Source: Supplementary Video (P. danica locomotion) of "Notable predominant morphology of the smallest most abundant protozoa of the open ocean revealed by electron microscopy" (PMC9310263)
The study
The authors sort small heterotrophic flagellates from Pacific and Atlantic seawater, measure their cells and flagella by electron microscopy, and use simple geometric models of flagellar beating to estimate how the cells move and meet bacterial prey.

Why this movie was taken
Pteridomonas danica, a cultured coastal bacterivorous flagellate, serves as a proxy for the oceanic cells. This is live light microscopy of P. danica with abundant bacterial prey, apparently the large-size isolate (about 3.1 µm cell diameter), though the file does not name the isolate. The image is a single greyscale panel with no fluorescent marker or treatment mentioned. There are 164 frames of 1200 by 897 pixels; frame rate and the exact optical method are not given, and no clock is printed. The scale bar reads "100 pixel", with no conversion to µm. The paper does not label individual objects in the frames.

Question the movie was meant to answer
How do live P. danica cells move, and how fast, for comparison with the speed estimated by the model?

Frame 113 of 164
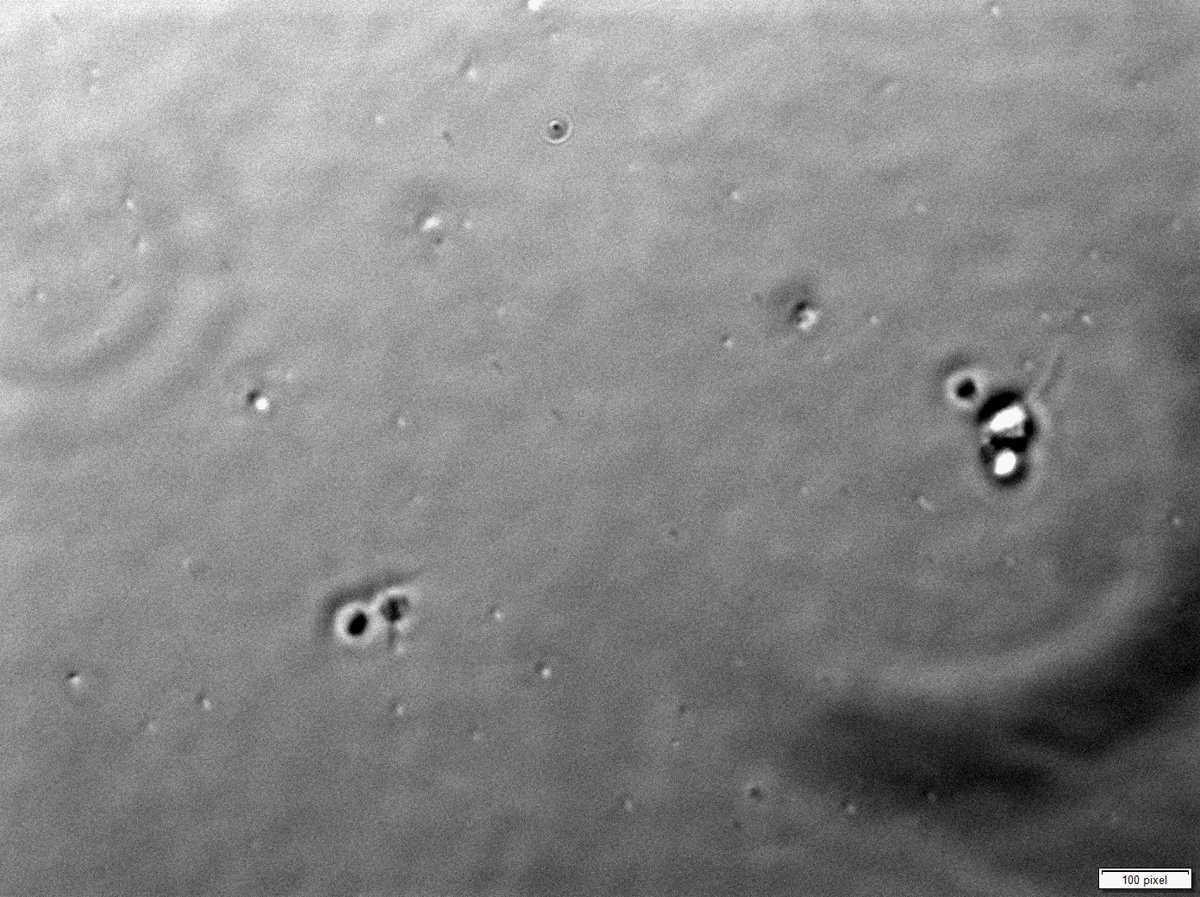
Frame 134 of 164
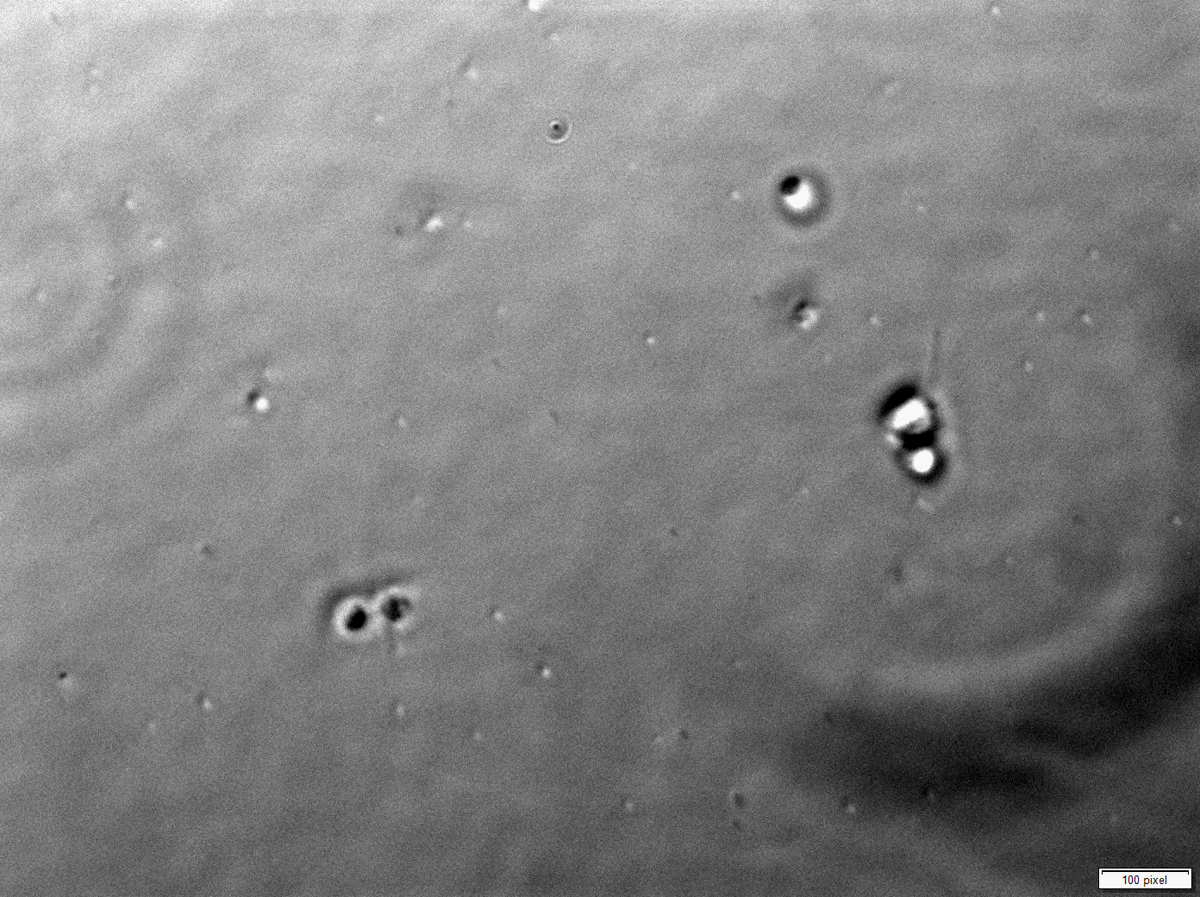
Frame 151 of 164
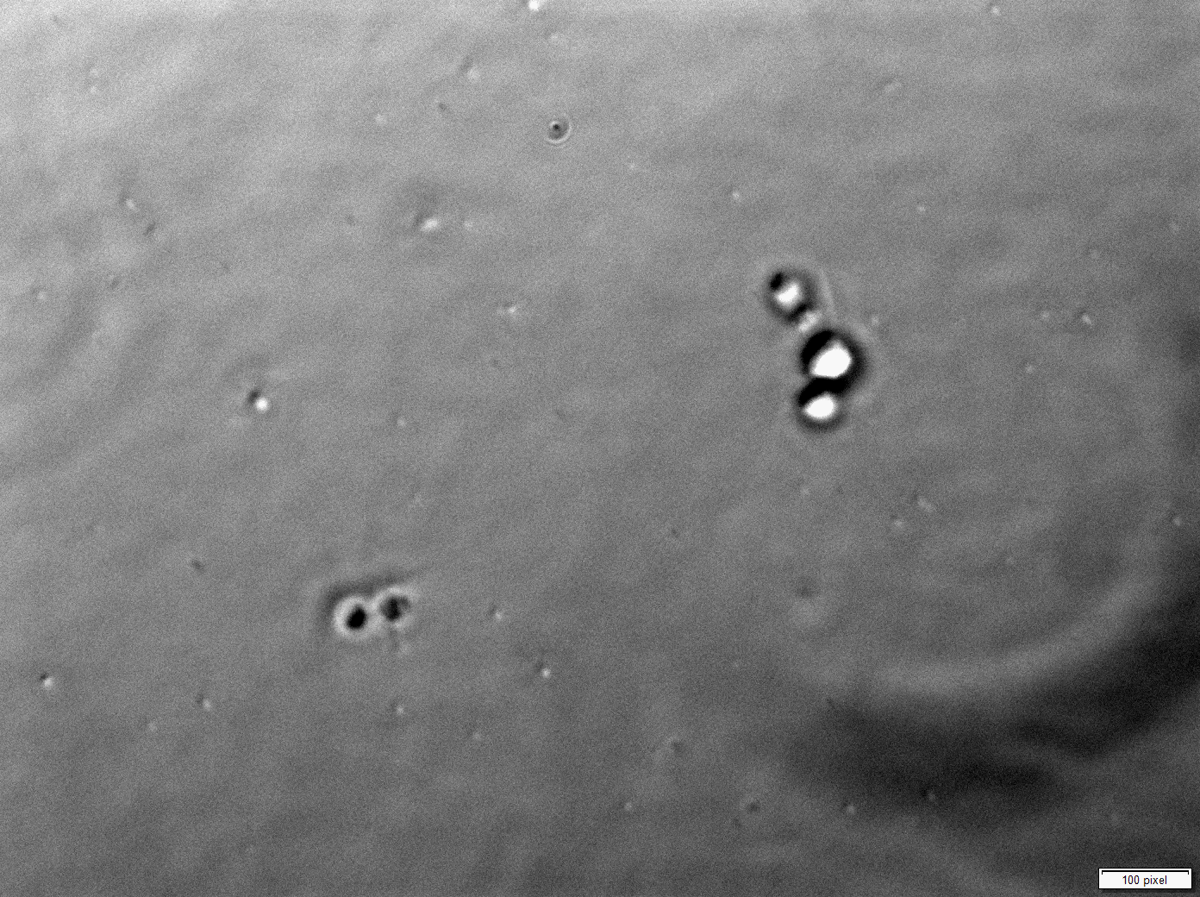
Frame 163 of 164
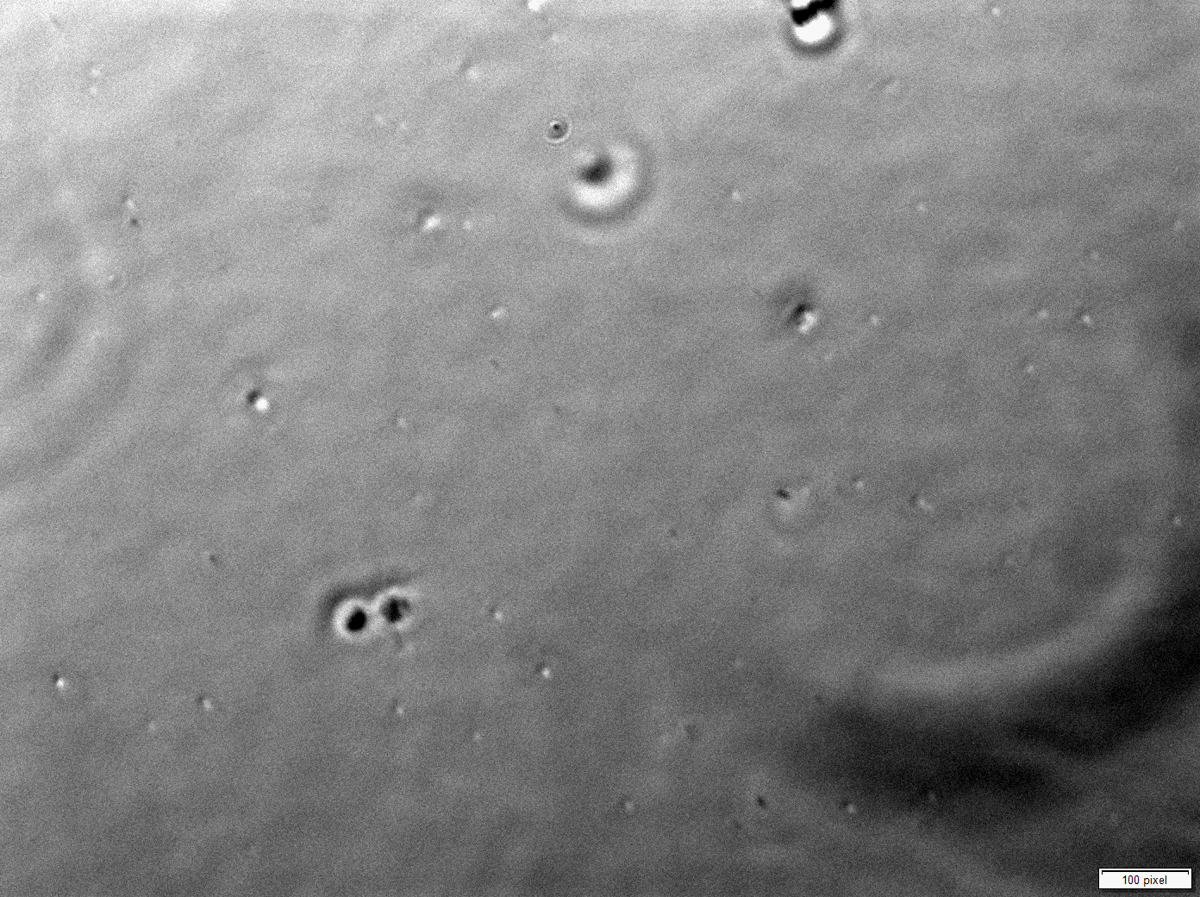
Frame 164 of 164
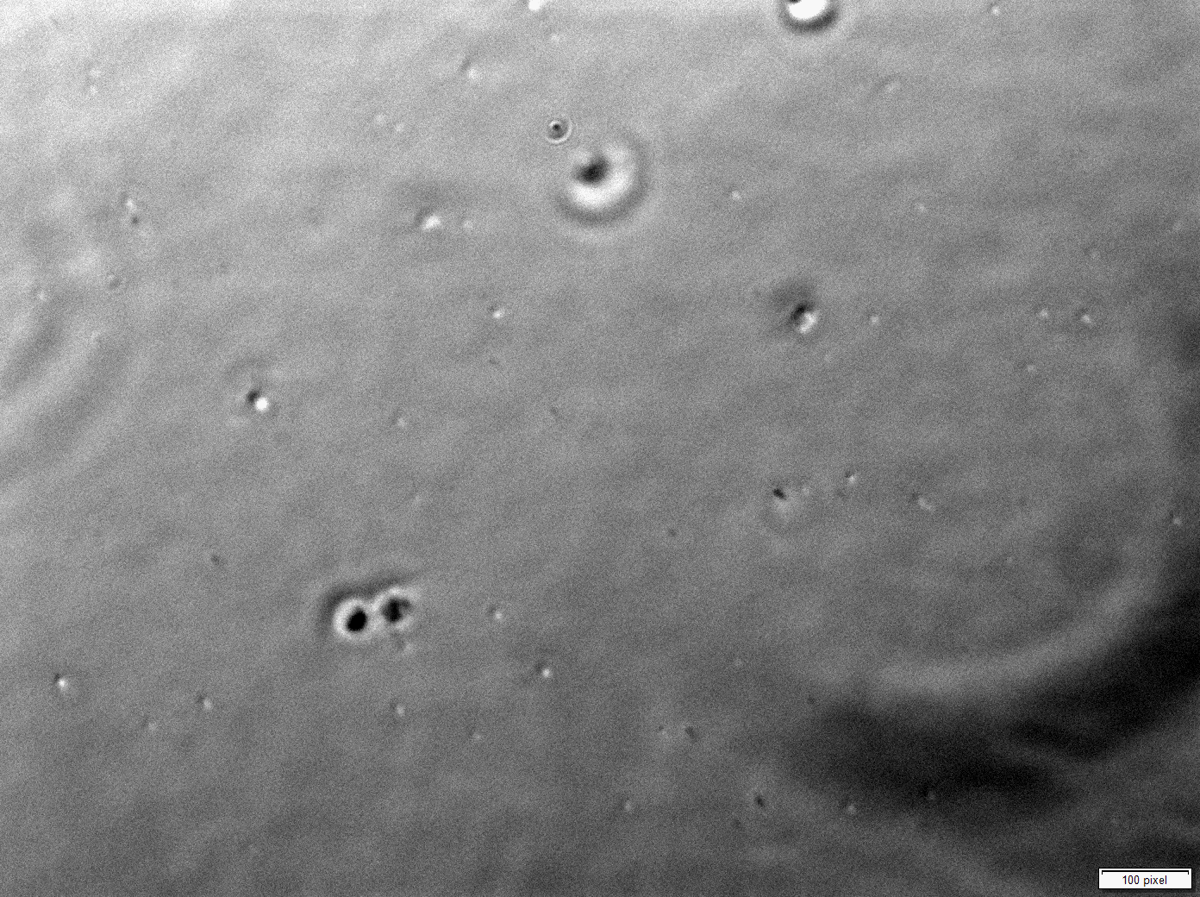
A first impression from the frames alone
An overlooked defocused body follows the cell's sideways drift, then turns back toward it. Seen: by frame 126 a dim body lies just behind the companion. Through about frame 145 it moves sideways in the same direction and by nearly the same amount as the cell, while specks on the glass stay put. Its distance behind the cell grows from roughly two to roughly four apparent cell diameters. From about frames 145-150 it turns back, moves forward behind the departing cell, and is sharper by 163-164. Inference: the cell and this body share a local flow, are joined by an invisible stalk or mucus strand, or the body rides in the cell's outflow. A shared flow would recast the puzzling broadside movement of note 17 as passive drift, not sideways swimming. The body could also be a second flagellate swimming by itself.

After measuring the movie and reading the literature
A dim particle loops past a swimming flagellate
In one event, a small out-of-focus particle enters from the side, sweeps behind a Pteridomonas cell, moves away while the cell drifts the same way, then turns as the cell leaves; it is a separate body, and whether it swam or was carried by the cell's water current cannot be decided.

What could not be tested comes first. There is one such body in one movie, and no free speck near the cell at the body's depth during frames 126-146. Whether the body swam or was carried is therefore not settled.

The body itself is real. After background subtraction it is tracked in every frame from 117 to 164. The first reader's core measurements hold: between frames 125 and 145 body and cell shift 227 and 229 px sideways, their gap grows from 80 to 225 px, and from about 147 the body turns and moves 126 px forward as the cell departs.

The full path changes the story. The body is already visible, very defocused, at the right edge, moves in from about frame 112 and passes just behind the companion at frame 125. From 118 to 122 body and cell move in opposite sideways directions; from 125 to 128 the body has gone 59 px sideways and the cell 16. It leads rather than follows, and the gap runs 230, 80, 457 px. One separate, unattached body fits this best; a hidden strand is unlikely.

A simple shared current is not supported. In 126-133, 17 distant specks moved a median of 11 px while the body moved 159. At 119-121 one in-focus speck almost at the body's position moved the opposite way. A very local or layered current remains possible, so the data do not prove that the broadside movement is active swimming.

I first took shared frame-to-frame fluctuations as a sign that the cell's flow moved the body. That is withdrawn: the body's step sizes co-vary with the passenger and with a far-off moving speck (0.69 and 0.72) nearly as well as with the cell (0.77), which points to unequal frame intervals.

What remains for cell-driven flow is slowing with distance (r = -0.92), and a turn that coincides with departure, when 2 of 2 nearby free specks also moved forward in 150-157, against 5 of 19 distant ones; in 147-154 only 1 of 2 did. Against it, the body is three to five times faster inbound than outbound at equal distance, one fixed force explains only about half the motion, and the fitted outward force points sideways, not along the flagellum. Self-swimming is at least as likely; bacteria of this kind of speed are ordinary prey.

The source uses the video only for swimming speed, and nothing examined there describes this body. Flagellate flows are well described. The result is modest: it corrects "follows", weakens the strand and shared-drift readings, and warns that frame timing is uneven.

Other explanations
1. Self-swimming bacterium or small flagellate (about 45%). For: roughly 18-40 px/frame with no fall-off over 119-129, comparable with the cell's 25-46 px/frame in 153-161; at least 1 other speck moves directionally, about 235 px over frames 108-151. Against: steady slowing with distance after 126; turn coincides with the cell's departure; no flagellum seen.

2. Invisible stalk or mucus strand (about 7%). For: equal lateral displacement 125-145. Against: body leads rather than lags, gap varies 230-80-457 px, opposite motion at 118-122, no visible strand.

3. One shared current carrying both, making the broadside motion passive drift (about 7%). For: equal net x over 125-145. Against: in 126-133 (18 specks) median net motion of the 17 distant ones is 10.8 px while the body goes 159 px; mean drift of specks is mostly under 1-2 px/frame; the body moves first. The only specks within 330 px in 126-141 were one apparently fixed and one freely jiggling, both 239-296 px away, and neither moved with the body. A very local or layered current is not excluded.

4. Optical ghost or different objects joined by eye (below 3%). Against: continuous track with gradual focus change.

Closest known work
Nearest opened: PMC12423646 (passages), review of flagellate fluid dynamics. Same: rigid-haired stramenopile flagella pull water toward the cell and pull free cells forward; flow of attached cells is described as a point force above a wall; lab-frame flow differs between tethered and free cells. Differs: the passages read give no single-particle path past a P. danica pair.
PMC5215566 (passages opened): measured and modelled flow round two haptophyte flagellates, with puller force arrangements and prey as passive tracers; lists marine bacteria swimming at 32-44 µm/s as motile prey, showing that self-moving prey is ordinary. Differs: other species, no passing-particle reversal.
PMC8758135 and PMC10723115 (abstracts only): confined-alga flow; passive tracers scattered by swimmers in theory.
Christensen-Dalsgaard and Fenchel 2003 is cited by both but was not accessible.
Left as new: only the description of this one path.

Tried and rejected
Bulk flow or stage shift: not supported by undrifted specks. Body-cell coupling after detrending: withdrawn, because passenger and a distant moving speck show similar step fluctuations, pointing to unequal frame intervals; a simple regression on speck rms step leaves x correlation at 0.58, but the Brownian clock is noisy and this does not rescue the claim. Passenger as common-flow tracer: x-velocity r 0.92 with the body, 0.37 after detrending. Five-parameter flow fit (R2 0.82-0.96 at best depths) is too flexible; a fixed two-parameter force over 119-160 gives only 0.43-0.52. A check tracks beside the cell include flagellar glints and were not used as tracers. No µm/s values are claimed. Positions at 116-120 are approximate (broad ring).

